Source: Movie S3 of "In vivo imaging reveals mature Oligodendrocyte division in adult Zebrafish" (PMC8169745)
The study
The authors ask what mature oligodendrocytes, the cells that make myelin, do in adult zebrafish during remyelination and under inflammatory conditions. They use optic nerve crush, optic nerve transplantation and live imaging of the optic nerve and retina.

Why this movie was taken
It is the retina part of the live imaging, chosen for better image quality. The fish is a living, anaesthetised adult Tg(olig2:eGFP); green is eGFP in olig2+ cells. TNFα (5 µg/ml), an inflammatory factor, was injected into the eye every 4 h; after 12 h the cornea and lens were removed, and the retina was covered with TNFα solution and flattened under a coverslip. Single panel, confocal, 15 optical slices 1 µm apart, one stack about every minute; printed clock, read as h:min:s. Scale bar 10 µm. White arrows point to processes of a chosen cell. The red and yellow balls are tracking marks added by the authors, not fluorescence.

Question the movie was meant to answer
How do olig2+ cells in the TNFα-treated adult retina behave over about half an hour, in cell body shape, number, position and processes?

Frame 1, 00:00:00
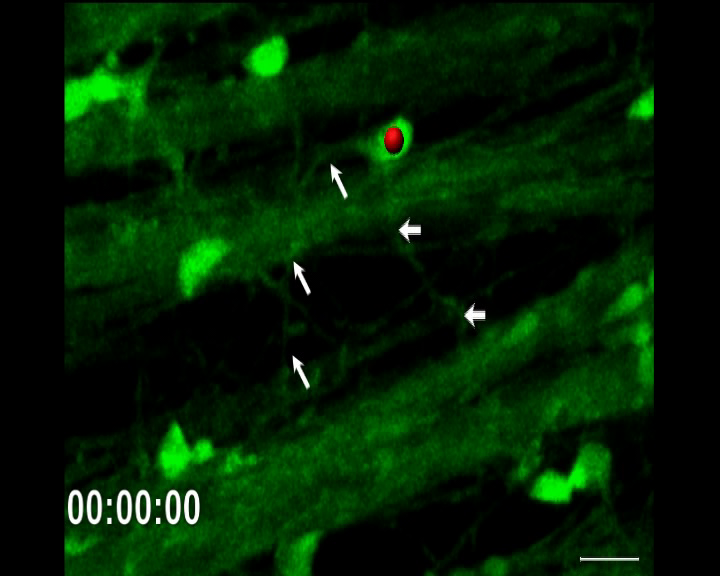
The retina's olig2+ cells, chiefly oligodendrocyte-lineage cells, are being watched among what are probably bundles of ganglion cell axons heading for the optic nerve. Unlike most mammals, fish can myelinate these axons inside the eye. A mature oligodendrocyte normally holds its cell body in place and sends out thin processes, each feeding a myelin sheath, while precursors move and divide more readily. Because eGFP fills the cytoplasm, it shows both bodies and processes, but it does not by itself separate those two stages.

After 12 h of TNFα, the cells are still eGFP-filled, with compact bodies roughly 6–8 µm across scattered along and between dim, parallel bands. These bands probably combine eGFP-containing processes and sheath cytoplasm around the axons. The marked cell is still branched: its faint processes cross the dark gaps toward neighbouring bundles, some tens of micrometres away. Elsewhere, two bodies of unequal brightness touch, and one pointed body has small rounded pieces beside it. Division, crowding, swollen processes or damage could explain these, and one frame cannot decide.

The test is whether inflamed cells retract processes, change shape, move or divide. Exposing and flattening the retina also injures it, so TNFα may not be the only cause.

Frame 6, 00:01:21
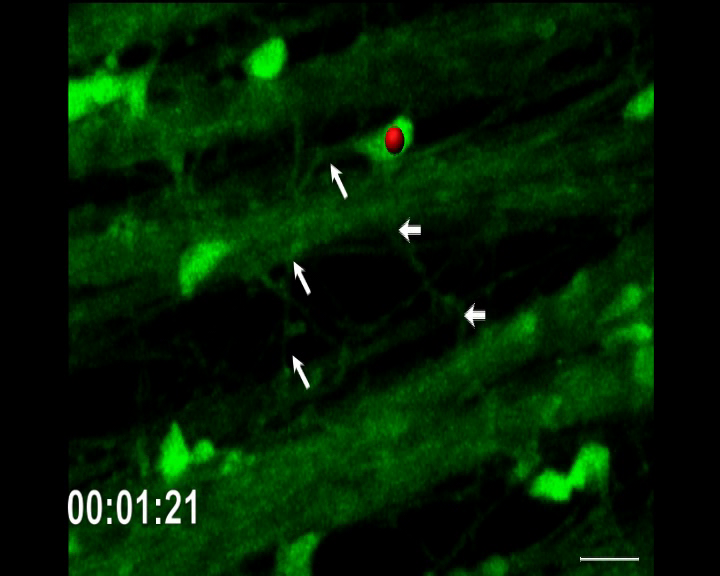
Over this first 81 s the olig2+ cells mostly hold their places and their branches, so TNFα exposure is not causing sudden retraction or mass movement. The marked cell's processes still cross the dark gaps to the neighbouring bundles. Its body now tapers more clearly toward the process beside it, a possible small change of shape. No cell has divided.

The clearest difference is in the touching pair: the dimmer body now nearly matches its partner. New eGFP could hardly mature that fast, so this body has probably shifted in depth relative to the optical slices, or the tissue has. Bodies along the nearby bundle also look sharper or change outline while its diffuse signal becomes patchier, which favours a depth shift of the flattened retina, though local cell movement could contribute. The pair's contact persists without visible separation, leaving crowding or a past division equally open.

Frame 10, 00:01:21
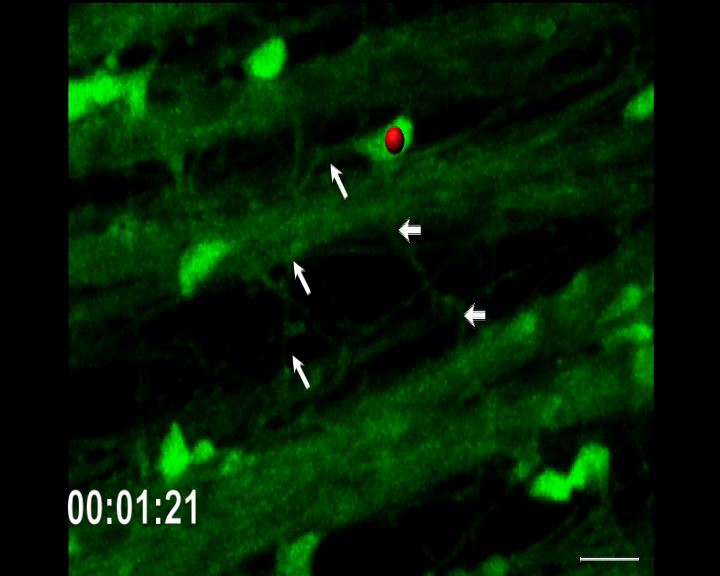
The olig2+ cells have had no new time in which to act: the clock still reads 00:01:21 and every body and process is the same, so this is the same time point held on screen. The unchanged cells are therefore not further evidence that they resist TNFα.

One caution applies to the earlier notes. The marked cell's process can be followed from its tapered body into the nearest gap, but the arrowed processes in the lower gap emerge from beyond an eGFP-filled bundle, where their continuity with that body is hidden. Assigning them to this cell rests on the authors' arrows, and some could belong to the bright cell at the bundle's edge or to others. If one retracts later, that would show a process being lost, but not by itself which cell withdrew it.

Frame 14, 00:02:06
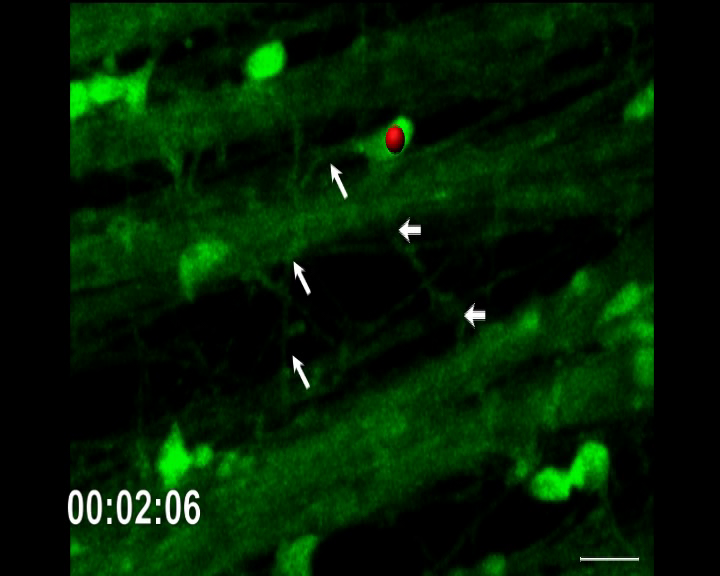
The olig2+ cells still keep their positions and branches over these 45 s of TNFα exposure, with no division and no clear retraction. The marked cell's body stays put and its tapered side still leads toward the nearest arrowed process. The arrowed processes across the lower gap also persist, so their contacts with the next bundle, whichever cells own them, are stable for now.

The largest change is in the bright cell at the bundle's edge: its eGFP dims and concentrates along one side, leaving a paler interior. This could be real rounding or swelling, or loss of cytoplasmic eGFP. More probably a different level of the cell is being sampled, because in the same step the upper solitary body looks rounder and short processes bridging the upper gap become more distinct. Those processes are therefore better read as coming into view than as new growth.

The touching pair now matches in brightness, mainly because the brighter partner has dimmed, which again suggests a depth change.

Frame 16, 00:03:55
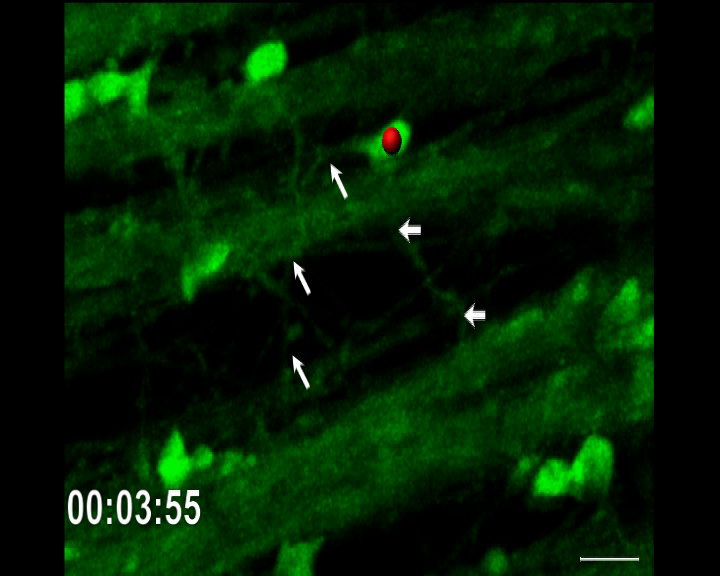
The olig2+ cells keep their positions and branches over these 109 s in TNFα, but several bodies change outline in place. The bright cell at the bundle's edge goes from broad with a pale interior to a slim, bent, strongly eGFP-filled body. Its signal came back too fast for new eGFP to explain, so the earlier dimming was probably not loss of cytoplasm or lysis. A different level of the cell being sampled remains the simplest reading, though real narrowing is possible.

In the touching pair, one body looks taller and the other more compact, while the body at the lower edge becomes more angular. Uneven tissue movement or modest cell reshaping could produce this mixture.

The marked body sits less than 1 µm from its earlier place relative to the steady solitary cell above, too little to call migration. Its nearest process and the arrowed processes across the lower gap persist. No cell divides, and the touching pair remains joined.

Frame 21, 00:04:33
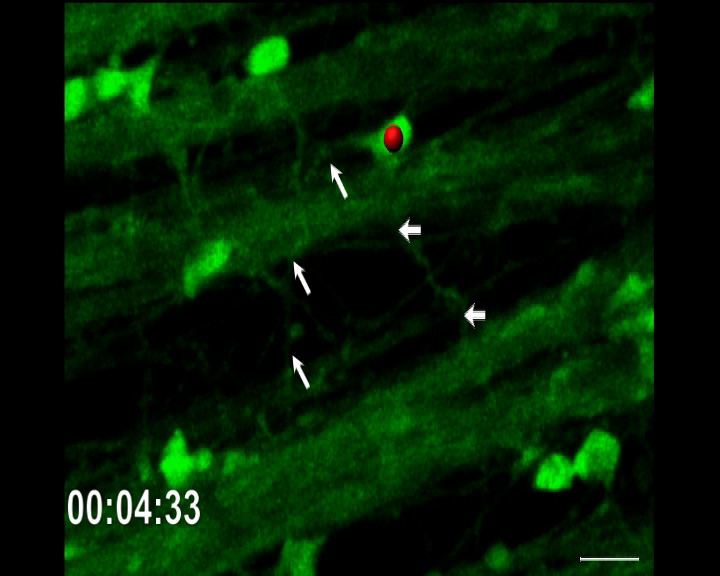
The olig2+ cells still hold their places under TNFα over these 38 s; most bodies shift by less than 1 µm, roughly together, as expected if the flattened tissue is drifting.

The touching pair changes most. Both bodies become more compact, the bridge between them narrows to a short neck, and a dark space opens between them and the bundle above. Two cells easing apart, or late division, could produce this neck. However, nearby bundle haze also thins and the fine processes across the lower gap sharpen, so a different depth being sampled is the simpler reading. The two bodies remain joined, and cell number is unchanged.

The marked cell keeps its taper, but its nearest arrowed process becomes fainter toward the tip, while a short extension shows below the body. This could be early retraction and reshaping, but needs to persist. The arrowed processes in the lower gap remain, so there is no general withdrawal.

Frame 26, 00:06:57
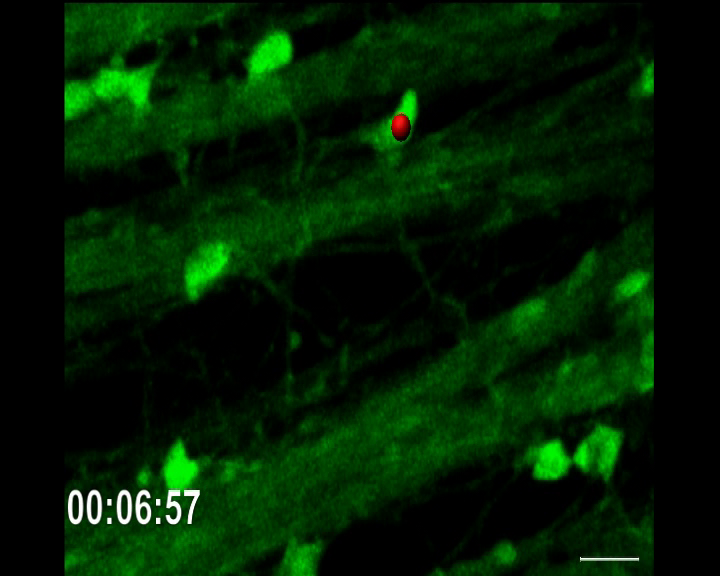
The marked olig2+ cell now changes shape markedly: over these 144 s its compact body becomes a slim, eGFP-filled lobe reaching about 4 µm farther into the gap above, while a dimmer part stays at the bundle. The tracked centre shifts about 2 µm, more than the solitary cell above, so simple sideways drift cannot explain it. Cytoplasm flowing into a cytoskeleton-driven protrusion is plausible, though tilt or a new depth could contribute; it is not yet migration.

The upper solitary cell changes too. It lengthens from about 10 to 12 µm as a dimmer base comes into view at its bundle, so it is no longer simply rounded.

The marked cell's faint process still crosses toward the first arrowed site, which weakens my earlier suggestion of retraction. With the arrows gone, the lower-gap processes also remain, one traceable to the next bundle.

In the touching pair, the neck shrinks to a pinched, nearly broken contact as both bodies become angular, consistent with cells easing apart but not proof of division. The rounded piece beside the pointed body is no longer distinct; absorption, detachment or depth could explain that.

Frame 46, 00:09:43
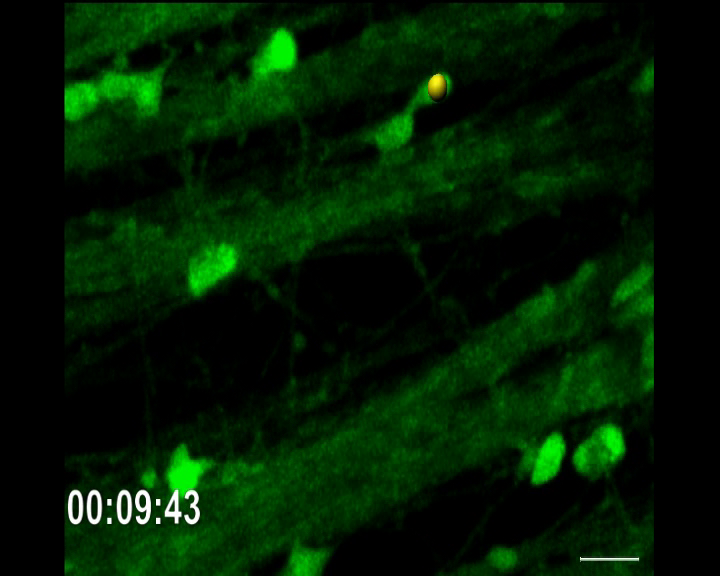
The marked olig2+ cell resolves into a dumbbell over these 166 s: its slim lobe advances about 6–7 µm farther into the gap, the bridge behind it narrows progressively, and the part left at the bundle rounds up. The two swellings end about 11 µm apart, still joined by an eGFP-filled neck. With neighbours drifting only about 1 µm, this is active shape change. Actomyosin constriction or traction by the leading lobe probably drives it. Cytokinesis, a nucleus squeezing along a process, or cytoplasm flowing into a protrusion all fit; without a nuclear marker, and with the neck intact, division is unproven. The new marker follows only the leading lobe, so its jump is not whole-cell migration.

The once-touching pair now shows a dark gap, mainly because one body narrowed while the centres moved less than 1 µm apart.

Several lower-gap processes persist, although one fades distally, and the process leaving the bundle-edge cell now carries a swelling. Local cytoplasm or cargo building up could cause this, as could early beading. The rounded piece that touched the pointed body has not reappeared; a smaller one lies on the body's other side, apart from it.

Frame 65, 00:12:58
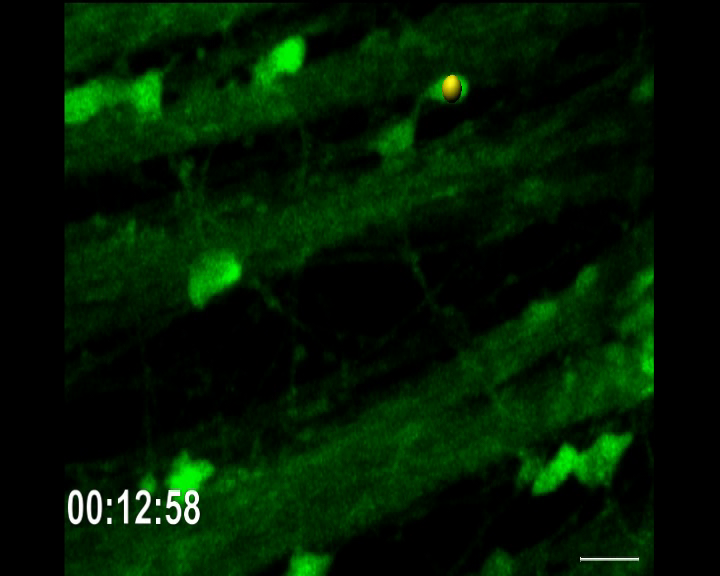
The marked olig2+ cell keeps stretching, but more slowly: its leading lobe gains only about 2.4 µm over these 195 s, while the neck draws out into a thin, still eGFP-filled thread. The lobes now lie about 13 µm apart. The rear part drifts with its neighbours, dims and becomes triangular, tapering into the thread. That suggests tension, with the front lobe pulling away, though depth could explain the dimming. A body moving along a leading process or late cytokinesis both remain possible, because the thread is intact.

Other cells begin to remodel. The pointed cell at the lower bundle pushes a blunt lobe from its shoulder from 00:10:48. The upper solitary cell now has a bright front and a dimmer base, which could be one stretched cell or two closely apposed ones.

The pair that had parted makes contact again by 00:11:53 as the left body leans over and its partner grows a pointed corner. This weakens my suggestion that they were finishing division; reversible shape change or shifting depth fits better.

Many processes persist, but one that bridged the upper gap now ends in a free fork short of the bundle above, perhaps a local withdrawal.

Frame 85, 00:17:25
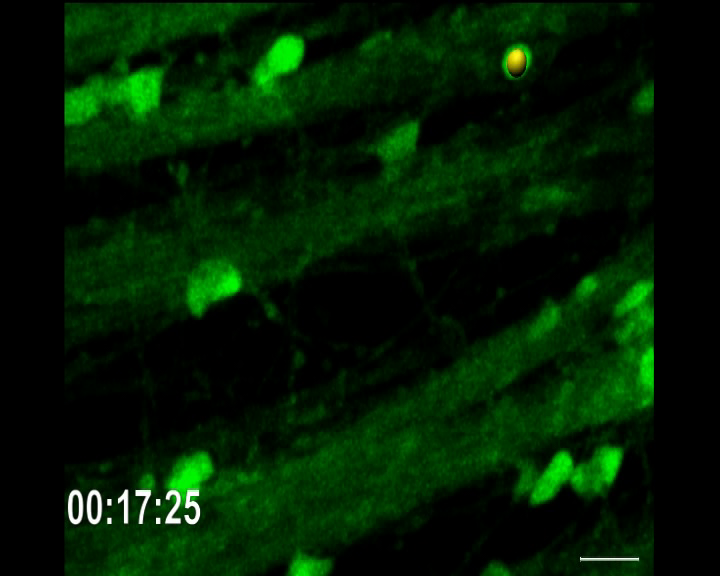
The marked cell's leading lobe breaks free of the visible tether and travels as a separate eGFP-filled body. It moves about 12 µm in 267 s, roughly along the upper bundle, at about 3 µm/min until 00:16:20, then more slowly. The previous interval averaged only about 0.7 µm/min, so the speed-up as the thread fades suggests release of a restraint. By 00:14:03 only a faint stub and a pointed tail remain, and by the end the lobe is rounded. Its partner stays put, still eGFP-filled, about 24 µm away.

One apparent body has thus become two. Abscission after division fits, and in cultured fibroblasts traction can itself break the last bridge (PMC5823655). Two overlapping cells parting or a shed fragment also fit; a thread too fine or deep to see remains possible. Actomyosin-driven motility probably powers the journey, because neighbours barely move.

The pointed cell's shoulder lobe swells as its original point disappears, leaving an oblong body leaning off the bundle. The upper cell stretches to about 15 µm near 00:15:15, then shortens slightly, so its elongation is partly reversible.

The other pair narrows its junction again. Lower-gap processes persist, while the free fork in the upper gap ends in a brighter bulb.

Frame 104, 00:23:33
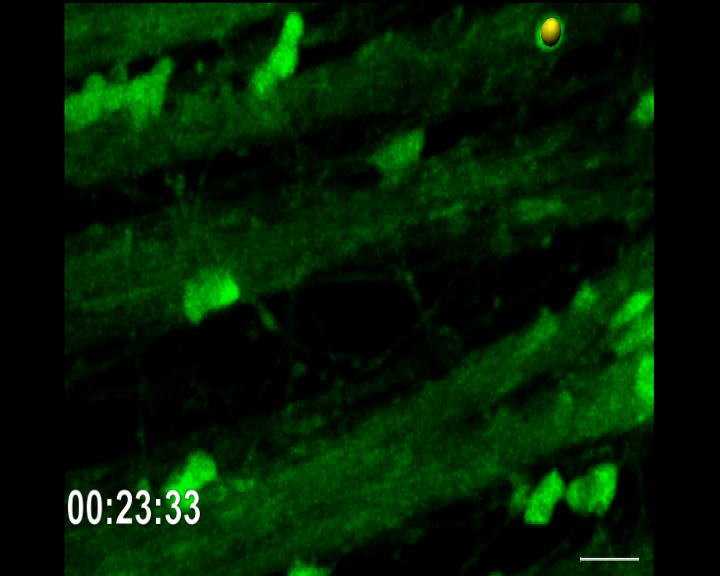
The separated eGFP-filled lobe keeps travelling after losing its visible tether, so this is sustained movement and not just recoil. It advances about 8 µm in 368 s, at roughly 1–1.5 µm/min, slower than its initial dash. It moves against a tissue drift of just over 1 µm, which rules out passive carriage with the retina. Its partner stays with the neighbours and keeps its eGFP, leaving the two about 33 µm apart. A migrating daughter or separate cell fits best, but a motile fragment, or a fragment carried inside an unlabelled microglial cell, remains possible.

The upper cell, already elongated with a bright front and a dimmer base, now draws that front into a slim lobe between 00:19:35 and 00:23:33. Its tip advances about 4 µm while the base stays at the bundle. This resembles the marked cell's first protrusion and probably reflects cytoskeletal extension.

It is not alone: the oblong lower cell gains a rounded head and a slight waist, and the last cell of the upper cluster pushes a pointed lobe about 3 µm into the gap. All these lobes lean toward the same side, which hints at shared guidance or shared tissue strain.

The other pair's junction thins to a near-point contact, while lower-gap processes persist.

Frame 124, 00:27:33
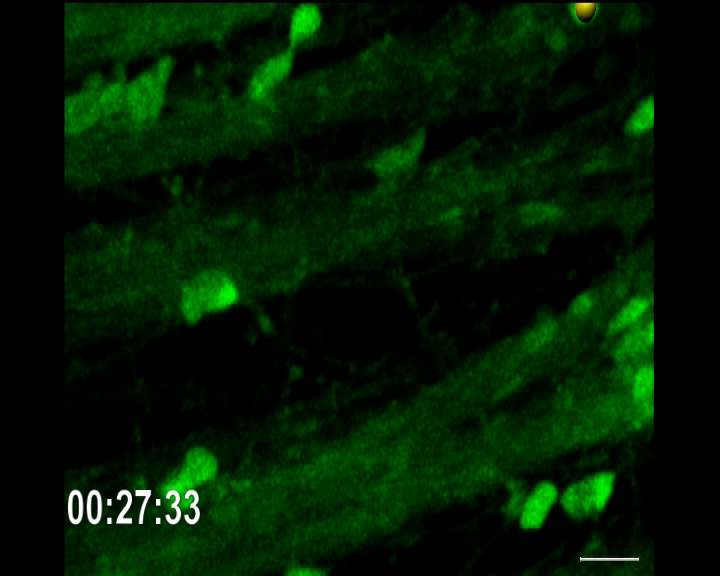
The upper olig2+ cell repeats the sequence that preceded the marked cell's separation. Over these 240 s its slim lobe thins in the middle and swells at the front into a dumbbell, with centres about 11 µm apart and a narrow eGFP-filled neck. Its rear part stays at the bundle. Local cortical constriction and traction by the front lobe probably drive this. Repetition argues for a shared mechanism, but because this cell had a bright front and a dimmer base long before it necked, two apposed cells parting cannot be excluded. Division is plausible but unproven without chromatin labelling; a body or cytoplasm moving along a process could look similar, and the neck is unbroken.

The lower oblong cell follows a related course: its head is now round and joined to its base by a waist, partly behind the clock.

The first cell's travelling lobe moves steadily about 7 µm farther, nearly 2 µm/min, and is now reaching the edge of the field. Its partner remains about 40 µm behind, dimmer and pointed toward the lobe's former path; reshaping, fading or depth could explain this.

The other pair shows a narrow gap again, within its earlier fluctuations. Several lower-gap processes persist while cell bodies remodel.

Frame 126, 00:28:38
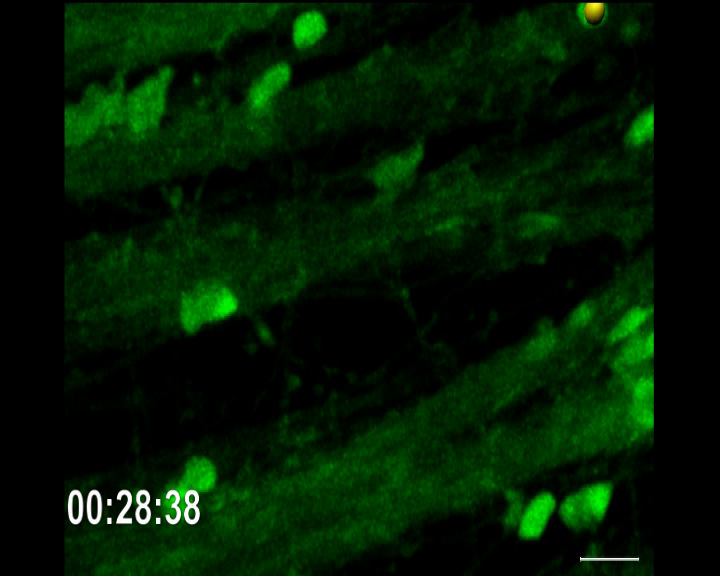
The upper olig2+ cell loses its visible neck within these 65 s, so a second apparent body has become two. The front lobe rounds up, the rear part ends bluntly, and a dark gap of about 3–4 µm lies between them. The tissue drifts about 1.8 µm; relative to it the front lobe advances only about 1 µm and the rear part stays put, so the neck was lost without the first lobe's dash.

Repetition and two similarly sized, eGFP-filled bodies favour division over shedding a small fragment. However, in other vertebrate cells daughters usually stay joined by a thin bridge for far longer than these few minutes, so a bridge may persist unseen, and neither nuclei nor chromosomes are visible.

The first cell's lobe travels on at roughly 2 µm/min against the drift, while its partner remains with the tissue. The other pair's gap and several lower-gap processes persist, so the remodelling stays confined to individual cells.

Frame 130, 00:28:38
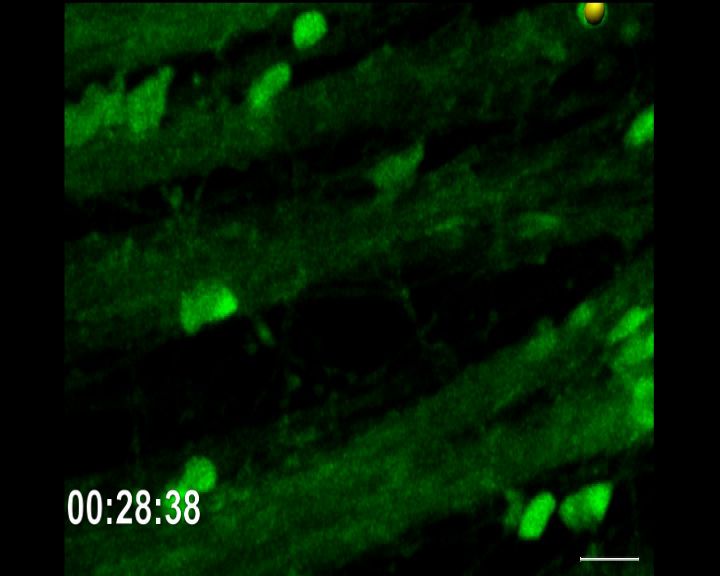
The olig2+ cells have had no further time to act: the clock still reads 00:28:38 and every body and process is identical, so this is the same time point held on screen. The upper cell's two bodies staying apart here is therefore not evidence that their separation is complete; that gap has been seen at only one time point.

One limit matters for reading both separations. Olig2-driven eGFP also labels precursors, which divide and migrate readily in other settings, so even if these are divisions, the movie alone does not show that mature, myelinating oligodendrocytes divided. Processes crossing toward neighbouring bundles are compatible with either stage. Nor can the behaviour be assigned to TNFα without an untreated retina, exposed and flattened in the same way, for comparison.

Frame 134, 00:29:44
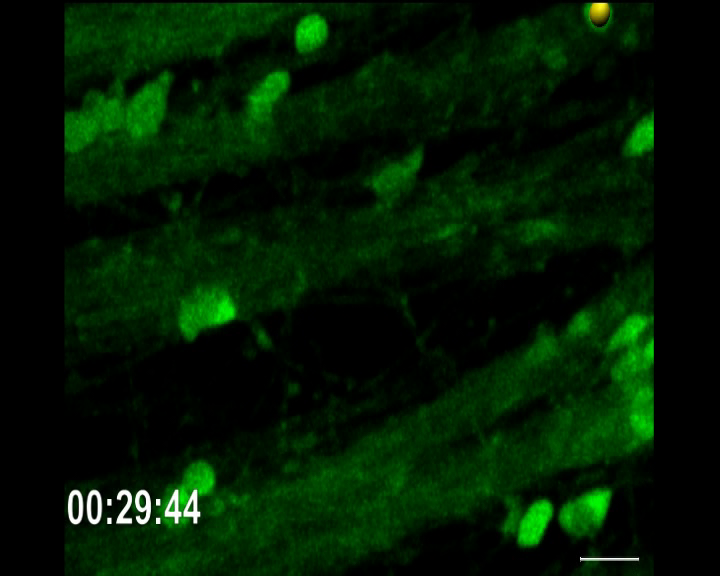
The second cell's two eGFP-filled bodies stay apart at a new time point, so their separation is no longer a single-stack observation. Over these 66 s the retina drifts about 1.2 µm; the rear body moves with it, while the front one rounds further and gains nearly 1 µm relative to the tissue, slightly widening the dark gap. No eGFP-filled thread reappears, although one too fine to see could remain. Rounding without a dash fits a cortex relaxing after the neck gave way, but division is still inferred from shape and number.

The first cell's lobe also keeps moving against the drift, at roughly 1.3 µm/min relative to the tissue, so it remains motile but somewhat slower, and it has not yet left the field as I suggested. Its pointed partner stays with the tissue.

The gap in the other pair persists, as do several lower-gap processes. Outline changes among the crowded bodies at the edge of the field could reflect depth.

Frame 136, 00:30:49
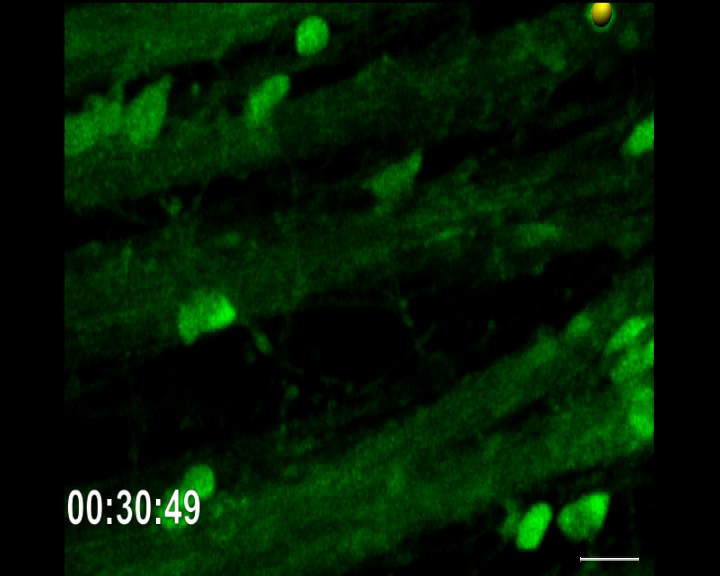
The second cell's two eGFP-filled bodies now nearly hold their separation. Over these 65 s the retina drifts about 0.5 µm and both bodies move with it. The dark gap, which had widened to nearly 5 µm by the last time point, changes by only about 0.2 µm, with no visible thread. The front body stays round, and it still shows no sign of the first lobe's dash. The rear body's eGFP looks more even along its length, which could be cytoplasm redistributing or a small change in depth.

The first cell's lobe also slows to roughly 0.6 µm/min against the tissue, although the field edge cuts it off and makes its centre uncertain. Its partner stays pointed and in place.

After half an hour, two cells have each given rise to two apparent bodies, one of them motile, and the lower cell has stretched into a round head and a base whose junction the clock covers. Most other neighbours stay in place and several processes persist. Division remains a leading reading, but chromatin and maturity markers, and an untreated retina, would be needed to confirm it and implicate TNFα.

